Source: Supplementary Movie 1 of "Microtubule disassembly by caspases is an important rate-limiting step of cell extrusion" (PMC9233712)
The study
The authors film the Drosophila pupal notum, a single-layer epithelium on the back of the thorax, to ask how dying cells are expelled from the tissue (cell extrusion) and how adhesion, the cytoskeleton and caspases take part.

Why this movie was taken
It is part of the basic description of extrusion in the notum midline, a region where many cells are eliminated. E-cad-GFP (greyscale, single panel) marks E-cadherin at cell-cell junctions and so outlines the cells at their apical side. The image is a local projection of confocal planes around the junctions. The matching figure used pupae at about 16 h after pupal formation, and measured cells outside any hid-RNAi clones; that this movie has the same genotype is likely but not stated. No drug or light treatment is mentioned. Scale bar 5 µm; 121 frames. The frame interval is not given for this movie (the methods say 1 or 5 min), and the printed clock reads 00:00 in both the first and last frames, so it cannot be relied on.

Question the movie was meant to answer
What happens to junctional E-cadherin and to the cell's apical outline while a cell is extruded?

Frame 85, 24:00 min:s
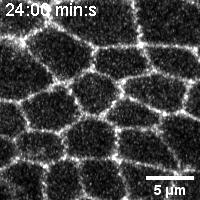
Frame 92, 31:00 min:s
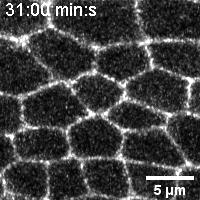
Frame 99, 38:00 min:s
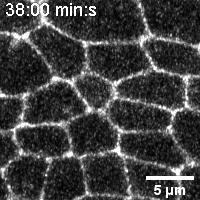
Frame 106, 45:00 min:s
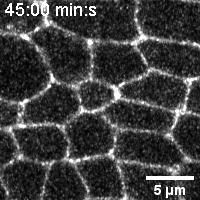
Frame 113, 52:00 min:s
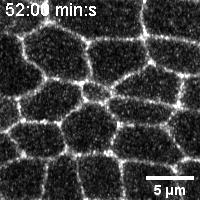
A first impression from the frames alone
The closing cell shrinks in ratchet-like steps while junctional E-cadherin is kept or slightly concentrated. Seen: after about 82 min of reversible area changes, the central apex drops at about 82–84 min, 91–97 min and from 102 min. It pauses between drops but never fully recovers, whereas its earlier dips rebounded. E-cadherin still encloses it. The notes' measurement gives mean junction signal at 1.0–1.2 times surrounding junctions up to 112 min, while the perimeter roughly halves. Inference: something locks in each loss, and adhesion is not shed first. Candidates are an actomyosin ratchet, progressive loss of internal support such as microtubules, or neighbours that stop giving area back. Only one cell is followed to closure.

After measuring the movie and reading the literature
Dying cell keeps adhesion; ratchet-like shrinking not demonstrated
In this movie one dying cell in the fly's back skin keeps its adhesion protein while its surface closes, and its apparent stepwise shrinkage, with only one clear pause, cannot be told apart from a decline with ordinary wobbles.

The tests that would decide a ratchet were not run: rebound per myosin pulse, many closing cells against area-matched living ones, and microtubule stabilisation. What follows rests on one closing cell here and three in Movies 9-11.

An expelled cell must shrink its apical face without tearing the sheet. The first reader proposed that this cell does so in locked steps while keeping E-cadherin. Retention holds in this cell; the locked steps are not demonstrated.

Three segmentation settings agree to about 4 pixels. For 80 minutes the area wanders between 1529 and 2230 pixels. The perimeter turns down at frame 87. Of three claimed drops, the first lies within the earlier range and rebounds by a third; the second ends in a clear pause at frames 99-103 (1099 to 1221 pixels); the third runs almost steadily to closure. That is one pause, not a staircase.

A smooth decline plus the cell's own earlier fluctuations, scaled to area, gives the same pause fraction, total rebound and step variability (P 0.43-0.79). Several results limit this. Fluctuations of fixed size do not fit, so damping is needed, which a ratchet could also supply. A quadratic-trend version put the rebound count at the upper edge of surrogates. In Movie 9 step variability exceeded surrogates (P = 0.042). No rebound above 3% of baseline followed inflection in 0 of 3 other cells' exceptions, that is, none of the three showed one; but Movie 10 paused earlier while already shrinking.

E-cadherin in this cell stays at 1.11-1.16 of other cells through frames 71-108 and briefly reaches 1.26 while the perimeter halves. Other references show a fall before closure (1.54 to 1.24; 1.34 to 1.21), mostly because badly segmented reference cells dip: the cell's own band changes by about 3%. Across movies E-cad is kept or raised in 3 of 4 cells and declines in 1 of 4, Movie 10, from 0.98 to 0.82. 'Retained, at most slightly raised' is as far as this cell goes.

The paper already cites this movie for E-cad increase and plots 27 cells. It shows fluctuating perimeters, unchanged myosin pulses and a higher contraction yield, and explains closure by caspase-driven microtubule loss and reduced resting area; that cause is untested in this movie. Ratcheted constriction before delamination is published for dying larval cells in fly abdomen, and ratchet-like ingression for mouse gastrulation. Nothing new is established.

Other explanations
1. True ratchet (about 8%). For: the pause at frames 99-103, whose smoothed rebound recovers only 8% of the preceding fall; pre-inflection pauses in Movie 10. Against: one clear pause in one cell, matched by area-scaled surrogates; no post-inflection rebound in 3 of 3 other cells. 'Never fully recovers' is built into choosing a cell that closes. Locking itself is untested.

2. Neighbours stop giving area back (about 12%). Neighbours fluctuate by tens of percent; no test here separates this from a shrinking resting area.

3. Segmentation, focus or drift makes the pause (about 5%). Against: the roughly 100 px rebound is seen at all three settings, which agree to about 4 px.

4. E-cadherin ratio inflated by vertices, saturation or a dimming reference. Partly true: two-cell contacts give 1.14-1.15 late against 1.06-1.18 before, and ratios depend on the reference. Retention in this cell survives; strong concentration does not, apart from a brief 1.25.

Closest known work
PMC9233712 (source, opened at passages): nearest for E-cad retention and for fluctuating perimeter with a higher yield per pulse. Not called a ratchet.

PMC7132776 (opened at passages; Pulido Companys 2020): nearest for the ratchet. Drosophila larval abdominal cells that constrict and undergo apoptosis show area fluctuations, then a 'late' phase of ratcheted constrictions leading to delamination. Differs: other tissue, apicomedial actomyosin foci, fluctuations that grow; it also reports constriction without pulsing.

PMC10171865 (opened at passages; Francou 2023): scattered mouse epiblast cells ingress by pulsed ratchet-like apical constriction, usually 2-4 phases, 41 cells; EMT rather than death.

PMC7403717 (abstract only): ratcheting in fly mesoderm needs beta-H-spectrin. PMC2657781 (abstract only): in apoptotic fly embryo cells Armadillo and E-cadherin levels are strongly affected, a contrast.

Left as new: nothing established. A ratchet in the notum midline would be a new tissue for a known behaviour, and is not shown.

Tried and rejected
Independent per-frame watershed gave jumping areas; replaced by marker-propagated tracking. First segmentation of Movies 9-11 fragmented cells; region merging fixed it, checked on overlays. Reference cells 20, 19, 24 and 27 swap or split labels, so the 61% fall of 'cell 20' is not used. The inner-apex E-cad rise appears here (1.07 to 2.22) and in Movie 9 (1.4 to 2.3, but 2.15 early from puncta), not in Movies 10 and 11; puncta, blur or a sinking apex could make it, and it was not pursued. Automatic onset in Movie 10 is late (area already about half of baseline), so its pre/post split is weak. No myosin-pulse analysis of Movie 2.

